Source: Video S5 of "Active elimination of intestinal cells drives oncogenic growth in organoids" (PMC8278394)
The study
The authors mix wild-type mouse small intestine cells with mouse intestinal cancer cells in 3D organoids, and study how the two populations affect each other. The cancer cells come from the small intestine of Villin-CreERT2 Apc fl/fl Kras G12D/WT Trp53 fl/R172H mice. Small clumps of both types are combined at 2:1 (wild-type:cancer), allowed to aggregate, and plated in basement membrane extract.

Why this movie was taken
It is a closer look by live imaging at wild-type cells in a mixed organoid; no inhibitor treatment is mentioned. Magenta is membrane-bound tdTomato (wild-type cells); green is Dendra2 (cancer cells). Both panels show the same organoid: left, a 3D reconstruction; right, a maximum projection of 6 Z stacks, in which the hollow interior (lumen) can be seen. Arrows and an asterisk are added by the authors to point out places of interest. The printed clock runs from 0 h to 25 h over 14 frames; no scale bar is visible in the frames seen.

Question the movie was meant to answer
How do the wild-type cells and the cancer cells behave over time, in shape, position and amount, when they share one organoid?

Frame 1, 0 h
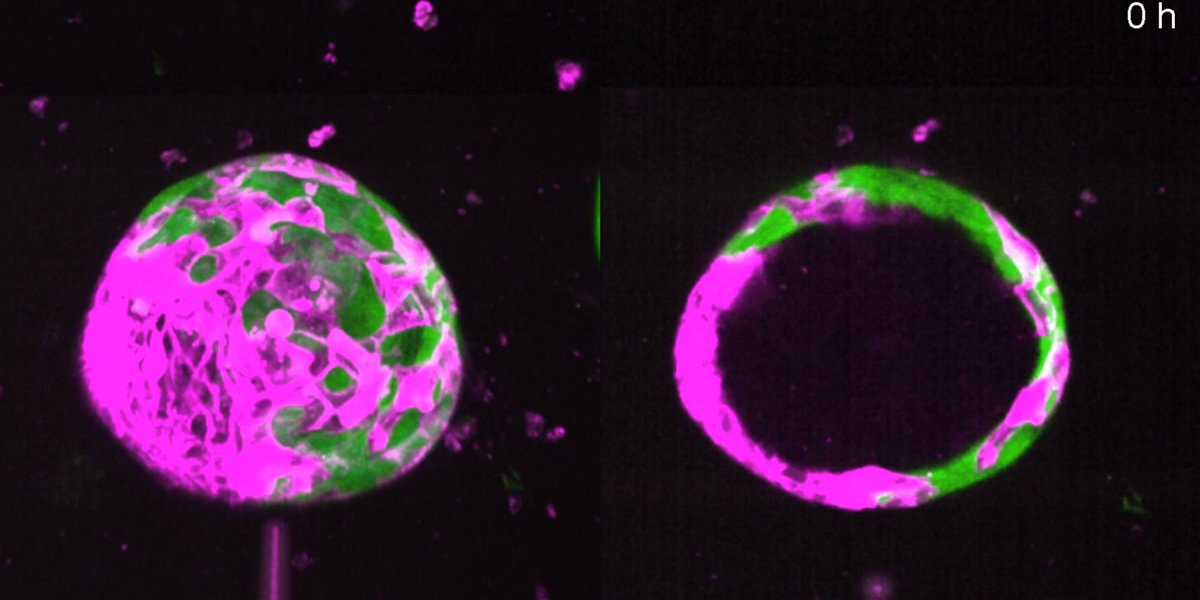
Two epithelial populations share one closed sheet around a fluid-filled lumen, with apical surfaces normally facing the lumen and basal surfaces facing the surrounding matrix. In healthy intestinal epithelium, Wnt-dependent stem cells divide, their progeny differentiate, and worn-out cells are extruded into the lumen while neighbours close the gap. The cancer cells escape much of this control: Apc loss keeps Wnt signalling on, Kras G12D drives growth signalling, and altered p53 weakens arrest and death responses. Mixing the two asks whether they simply coexist or whether one changes the shape, fate and share of the other, as in cell competition.

At 0 h the organoid is an intact, unbudded cyst, and the section shows both populations built into the same wall around a largely empty lumen. Wild-type cells start in the majority, with tdTomato over roughly three quarters of the visible surface. They hold a broad continuous territory along one flank; elsewhere they form strips and angular islands between smooth-edged Dendra2 cancer patches, and some cancer clusters are fully enclosed by wild-type cells. TdTomato is too bright in the large territory to compare cell shapes there with those in the mixed region. A solid tdTomato sphere and smaller round bodies may be dying or extruded cells, but one frame cannot establish that.

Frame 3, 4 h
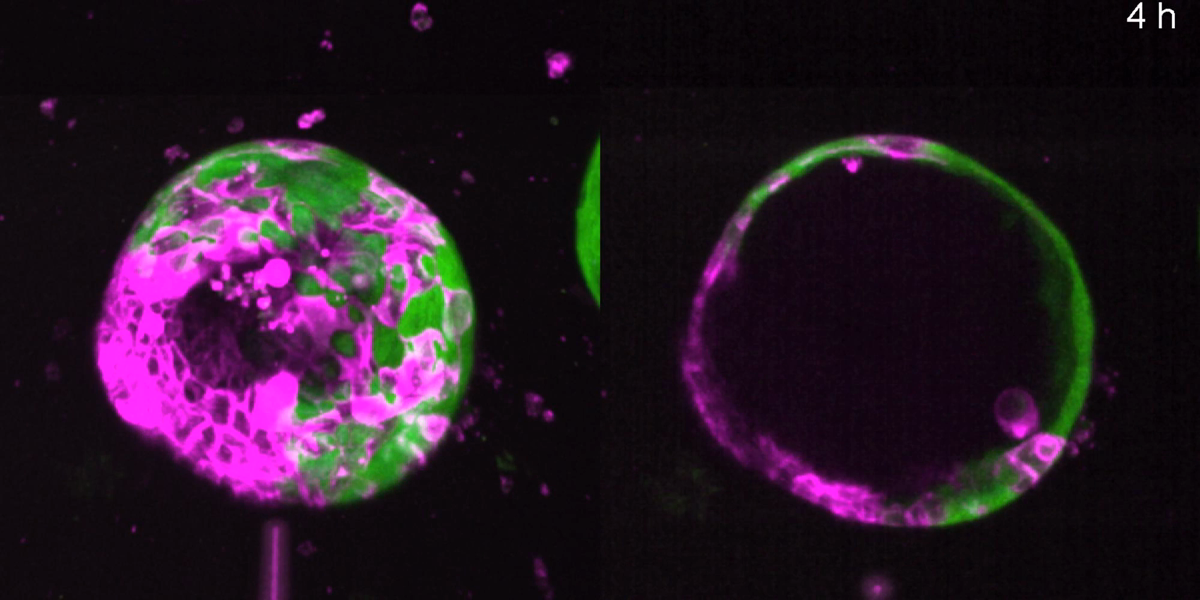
The two populations mostly keep their arrangement over these 4 h while the mosaic between them shifts slightly towards cancer. TdTomato covers about 78% of the visible surface at 0 h and 72% at 4 h, and part of even that fall reflects a patch that is missing from view. The section looks rounder and its wall much thinner from 2 h, but the organoid's outline in the reconstruction grows only about 2%. The section has therefore probably moved to a wider level, where it cuts the wall squarely, and stretching by luminal fluid is not shown.

At 2 h wild-type cells still cover the flank, but by 4 h its centre is a dim gap crossed by faint tdTomato strands. The wall stays closed in section, so this gap more likely marks wall left out of the imaged stack than cells lost. A solid sphere and a cluster of small tdTomato bodies stand out at its edge. A similar sphere and a few small bodies were visible at 0 and 2 h, so these are probably accumulated dead cells and fragments, not the product of a sudden death.

Both populations have bodies on the luminal side: one Dendra2 and one ring-like tdTomato body at 2 h, and a swollen tdTomato-ringed body against the wall at 4 h. Selective wild-type elimination is therefore not yet shown.

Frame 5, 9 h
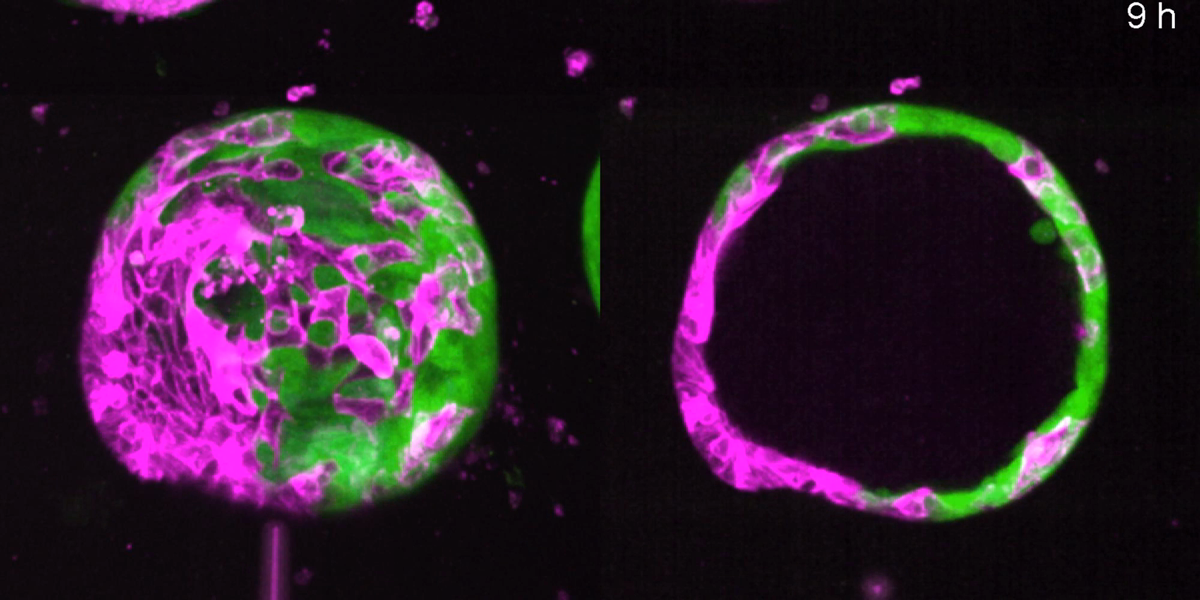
The cyst is growing, and the cancer cells account for most of the gain. Between 4 and 9 h the visible outline enlarges by about a quarter; Dendra2 area rises by roughly three quarters, while tdTomato area rises only slightly, so the wild-type share falls from about 72% to 62%. Division and spreading of cancer cells could both produce this, and the label cannot separate them.

Wild-type cells are being reshaped as their share falls. By 6 h a continuous network of tdTomato-outlined cells spans the gap seen at 4 h, so the wild-type territory was not lost. By 9 h many of its polygonal cells have become narrow and aligned, curving with a dense wild-type band beside a Dendra2-containing patch. Squeezing by expanding cancer clusters, tissue tension or collective movement could each align them this way.

The wall looks thicker in section at 9 h, but the section is also narrower relative to the whole organoid, so a shifted plane explains at least part of it. Small tdTomato bodies, consistent with dying-cell fragments, remain near the patch. The swollen tdTomato body leaves the section after 6 h, while one Dendra2 body sits by the same stretch of wall at 6 and 9 h, so visible cell loss is not clearly one-sided.

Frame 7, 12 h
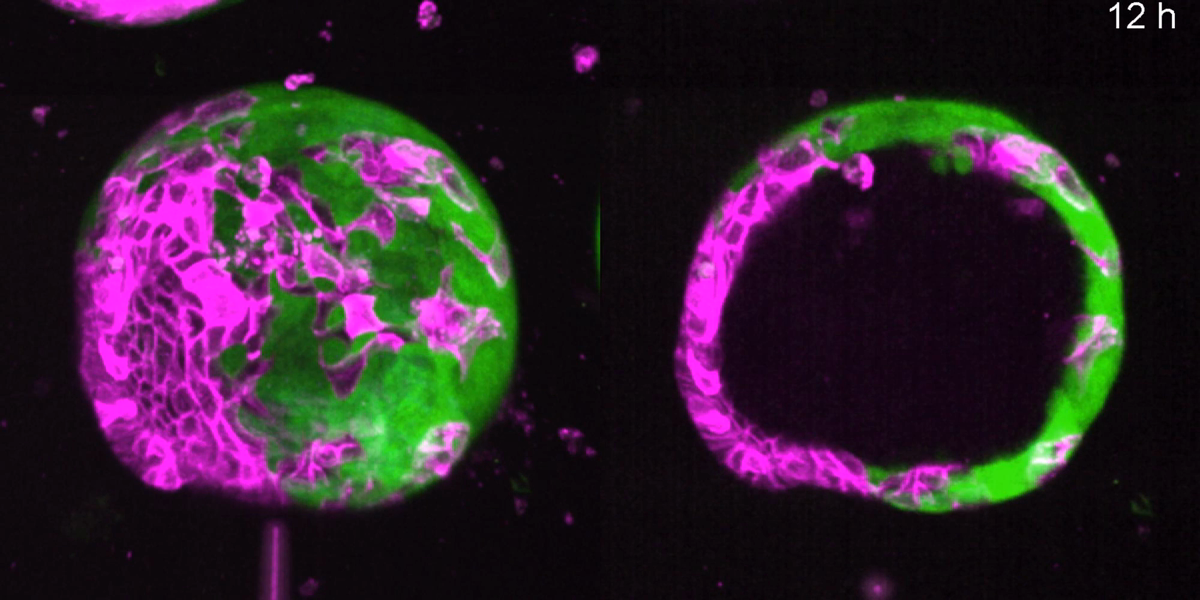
The cancer epithelium is becoming more continuous as the wild-type strands threading through it break up. At 9 h many strands still linked across the mixed region; by 12 h broader Dendra2 patches separate them into compact islands, several star-shaped with concave edges. Dendra2 area grows by about a quarter in these 3 h while tdTomato area hardly changes, so the islands form mainly as cancer cells spread between wild-type cells. Cancer cells probably bulge into and squeeze these remnants, although wild-type cells pulling together could contribute. On the cancer-rich flank, one remnant is drawn out into a thin strand. The large wild-type territory persists, and its curved, aligned band opens into a more polygonal mesh, so that alignment was transient.

A solid tdTomato sphere, a ring-like body and small fragments appear in the luminal section at 10 h. The reconstruction already showed such bodies at 9 h, so they record wild-type death that had begun earlier, brought into view by the plane. Two Dendra2 bodies also border the lumen at 12 h, so shedding is still not exclusively wild-type.

The lumen looks narrower at 10 h and wider again at 12 h, but the organoid's outline grows throughout; this is probably a change in the level of the section, not a cycle of fluid loss and refilling.

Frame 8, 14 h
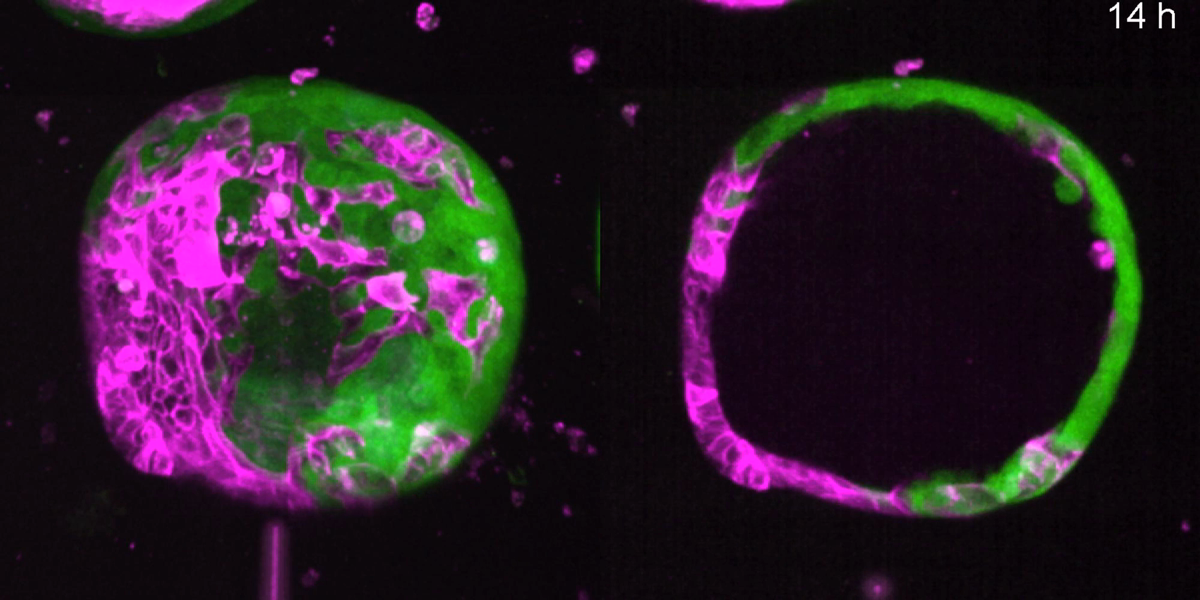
A stretched wild-type remnant on the cancer-rich flank collapses into a compact, two-lobed body, probably a dying cell or pair of cells. At 12 h a thin tdTomato strand crossed the cancer epithelium there and reached through much of the wall in section. By 14 h the strand is gone, a dense lobed tdTomato body lies at the same place on the luminal side, and Dendra2 cells fill the wall beneath it. Cancer neighbours have probably closed in as the remnant rounded up and moved apically. Death could have started the collapse, or squeezing could have triggered death.

This is not a general clearance of wild-type islands. The section now shows an almost unbroken Dendra2 sheet on that flank, but the reconstruction still contains several angular islands, so most have only left the section plane. The wild-type share of the visible surface falls only slightly, from about 57% to 55%. Another rounded tdTomato-ringed body appears among the islands, and a Dendra2 sphere borders the lumen beside a thin wild-type process.

The lumen looks larger and the wall thinner while the organoid's outline grows only about 2%, as expected from a section nearer the widest level; fluid stretching is not needed to explain it. The large wild-type territory persists.

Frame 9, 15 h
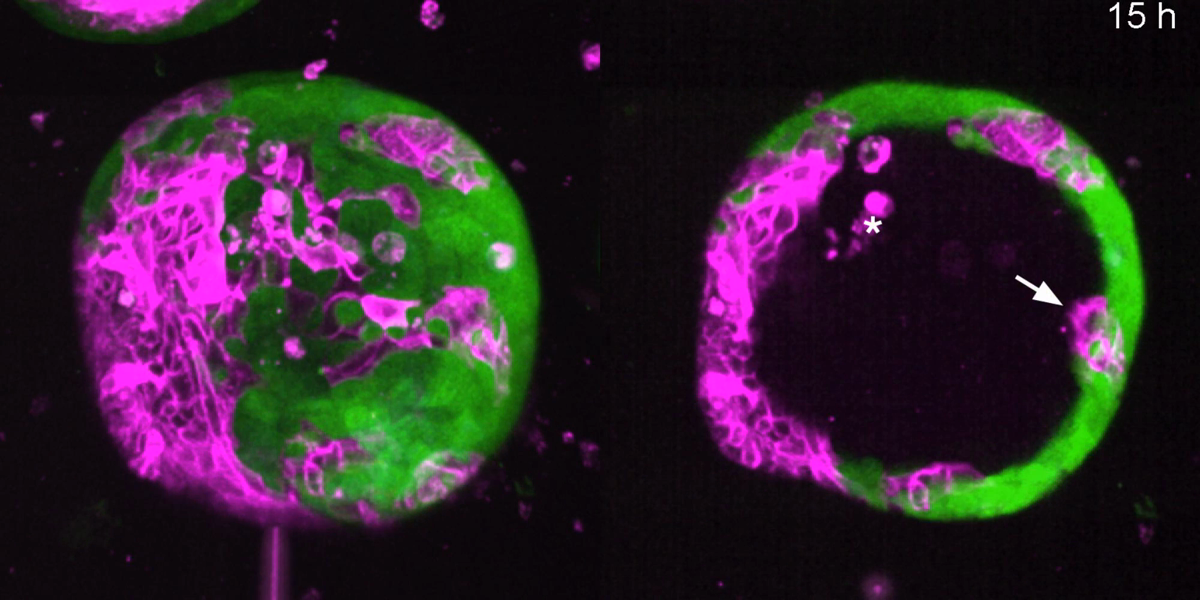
Wild-type islands caught among the cancer cells are probably being pushed towards the lumen. The arrowed cluster bulges inward from the cancer-rich flank and has Dendra2 cells around it, but its open tdTomato outlines still reach almost to the basal side. That would fit an early stage of cancer cells closing in beneath it, and one frame cannot show the cluster leaving. The reconstruction shows the same angular island in place at 14 h, so it has not just formed.

At the asterisk, a solid tdTomato sphere and fragments lie free in the lumen beside a ring-like body, consistent with dead or dying wild-type cells. Similar bodies were already in the 14 h reconstruction, so this is accumulated debris rather than a sudden burst of death. The two-lobed body formed by 14 h also remains in the reconstruction, still compact, so that collapse was not a passing change of shape.

The section's wall looks thicker and its lumen smaller, yet the whole organoid is slightly wider; the section probably now cuts the wall more obliquely, rather than the cyst deflating.

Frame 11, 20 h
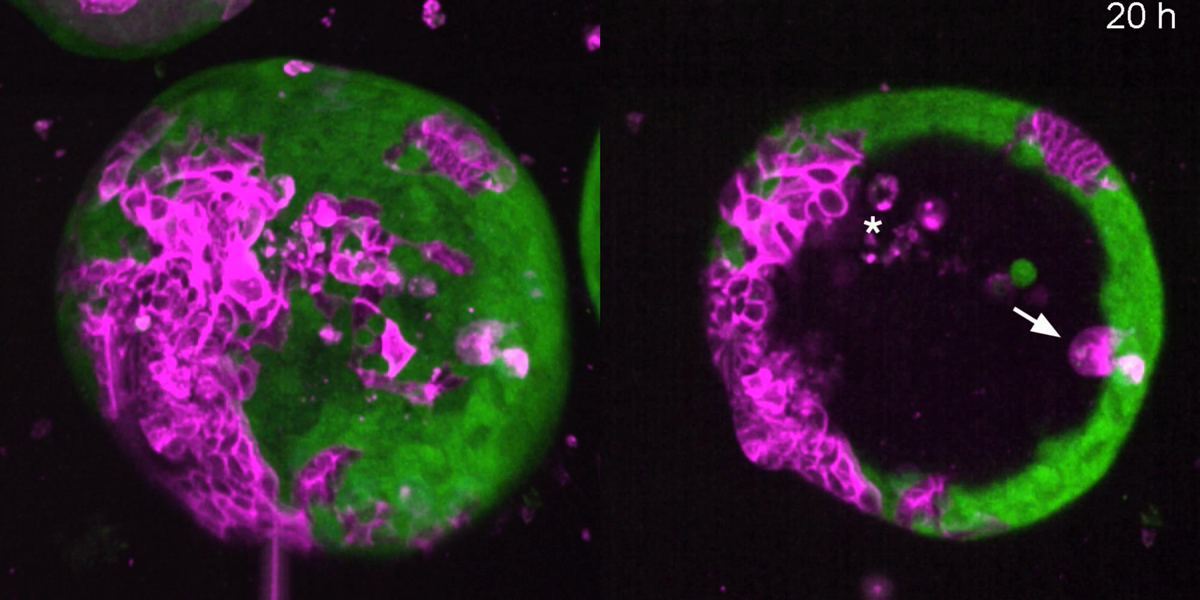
The arrowed wild-type island collapses into a rounded body bulging into the lumen, probably extruding apically. At 17 h its cells still had open outlines and processes reaching almost to the basal surface. By 20 h those outlines are gone, and a compact tdTomato body remains in the wall beneath. That body also carries Dendra2 signal, but no brighter than the adjoining cancer wall, so overlap within the projected slices is a sufficient explanation and engulfment by cancer cells is only a possibility. Cell death could drive the rounding, or squeezing by cancer neighbours could trigger both.

Not every enclosed island yields: another becomes a tight row of narrow, upright wild-type cells spanning the wall, suggesting lateral compression without loss.

The cancer front also reaches the large wild-type territory. A Dendra2 patch cuts into its outer side from 17 h, and by 20 h a narrow cancer strip lies outside it along the flank. Inside, long strands give way to small, tightly packed outlines, as expected if wild-type cells are being crowded, although a changed viewing depth could add to this.

The organoid widens and its cancer-rich wall thickens, consistent with cancer growth, although the plane may contribute. A Dendra2 sphere in the luminal section shows that shedding still isn't exclusively wild-type.

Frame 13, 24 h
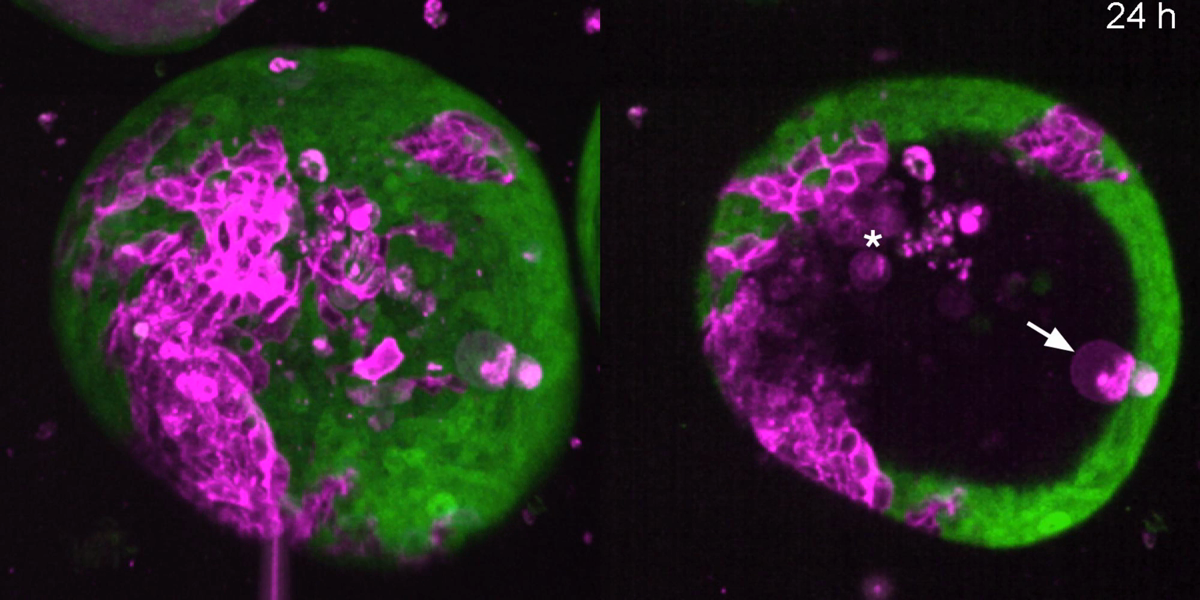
Cancer cells are now enclosing the last large wild-type territory, which shows signs of breaking up. At 20 h only a narrow Dendra2 strip lay outside it; by 22 h that strip spans about a tenth of the organoid's width, so wild-type cells no longer form the outer flank there. In section, Dendra2 patches occupy the wall at one end and extend along the basal side, while the middle loses its clear cell outlines and spreads as granular tdTomato material towards the lumen. Cancer cells have probably moved in beneath wild-type cells that are crumbling or being shed, though an oblique cut could add to the blur.

The arrowed remnant is probably dying as it leaves the epithelium. It bulges a little further by 22 h, then by 24 h swells into a large, faint tdTomato bubble with dense material packed against the wall, as expected if a dying cell's membrane balloons while its contents condense. The compact body beside it keeps its distance from the basal surface, with a thin Dendra2 rim outside it. Both still touch the wall, so extrusion is incomplete.

The upright row stays ordered until 22 h but is irregular by 24 h, without an obvious loss of area, and a smaller island near the large territory thins to ragged strands. More tdTomato fragments lie near the asterisk, consistent with continuing wild-type death.

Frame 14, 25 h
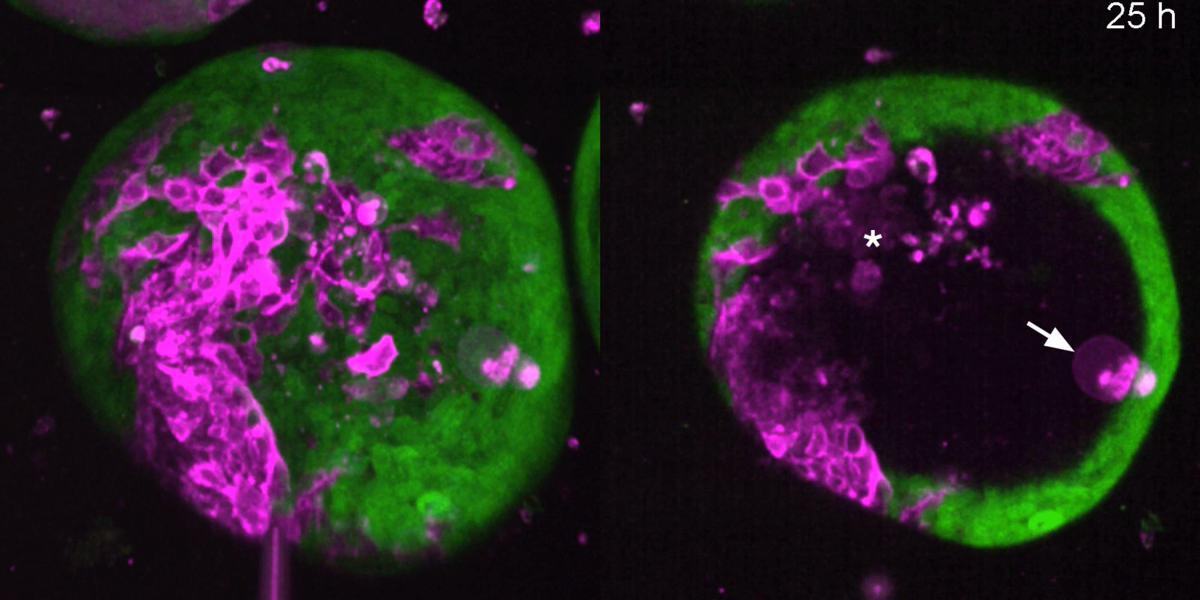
Little changes in the last hour, and the wild-type cells remain hemmed in and only partly removed. The arrowed remnant stays stuck partway out: its tdTomato bubble and condensed contents barely change and still touch the compact body at the luminal surface. A thin layer of Dendra2 cells lies basal to both, so the cancer sheet has probably sealed beneath them, but detachment is not seen.

In the large territory, Dendra2 signal extends a little further along the basal side of the granular middle, which fits cancer cells undercutting it. Wild-type cells at the lower end still have clear outlines and stand as narrow upright cells in section, so the territory is failing unevenly rather than all at once. The irregular island that had been an upright row also keeps outlined cells.

By 25 h cancer cells hold about 70% of the section's rim and over half of the visible surface, from about 40% and 20% at 0 h. Wild-type cells survive in one large, irregular territory and scattered, distorted islands. With tdTomato debris in the lumen, this fits cancer cells outcompeting wild-type neighbours, but the share has shifted mainly through cancer expansion, elimination is incomplete, and the cause of death remains unshown.

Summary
Wild-type and cancer cells share one closed epithelium around a lumen, so each population's space depends on its growth, shape, movement and loss. At 0 h wild-type cells are the majority, with a broad flank plus strips and islands threaded between Dendra2 cancer patches. From 4 to 12 h the cyst grows mainly through its cancer cells, while wild-type cells align, rearrange and break into compact, often concave islands. Between 12 and 14 h a stretched wild-type remnant collapses into a lobed body on the luminal side. From 17 to 20 h the arrowed island rounds up and bulges into the lumen; by 24–25 h it has ballooned but remains attached. From 20 to 25 h cancer cells spread around the outer flank of the large wild-type territory, whose middle turns granular. By 25 h the organoid is roughly a quarter to a third larger in diameter. The wild-type share of the visible surface has fallen from about 78% to 44%.

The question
The movie answers partly. In amount, Dendra2 area rises several-fold in the reconstruction, while tdTomato area stays roughly level or falls by up to a fifth, depending on the cut-off. The falling wild-type share is therefore mostly cancer expansion, with some wild-type loss. In shape, wild-type cells go from connected strips to fragmented islands, crowded patches and luminal debris, while cancer patches merge into a nearly continuous sheet. In position, two remnants move towards the lumen (12–14 h and 17–25 h), although complete extrusion is not seen. The section's level changes, so its swings in wall thickness and lumen size are weak evidence for fluid pressure. Dendra2 bodies are also shed, and dead cells normally collect in organoid lumens (PMC8666359). In the study's other movies, pure wild-type area grows about 1.4-fold in 25 h, and wild-type area in another mixed organoid rises to about 20–25 h, then falls to about half its start by 55 h. This supports competition and suggests 25 h catches an early stage. Later work from the same group reports that elimination of wild-type cells depends on JNK (PMC11068562); this movie carries no death or JNK marker and cannot test that.

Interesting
1. Cancer cells appear along the basal side of the large wild-type territory at 22–25 h as its middle loses cell outlines. They may undercut wild-type cells and lift them off the matrix, or fill space left by dying ones. Confidence is moderate for the pattern and low for the order; isotropic 3D imaging with a basement membrane label and a caspase reporter would test it.

2. One stretched remnant collapses within about 2 h, while other enclosed islands keep their outlines for 10 h or more. Survival may depend on an island's size or its length of contact with cancer cells. Confidence is moderate for the pattern and low for the cause; tracking islands of different sizes with a caspase reporter, against pure wild-type controls, would test it.

3. One enclosed wild-type island forms a tight row of narrow, upright cells at 20 h and is irregular by 24–25 h without clear loss. Cancer growth may compress it laterally, although a changed viewing angle could alter its appearance. Confidence is low to moderate; laser cuts in the adjacent cancer sheet would show whether the cells relax, and YAP or p53 reporters would show their response.

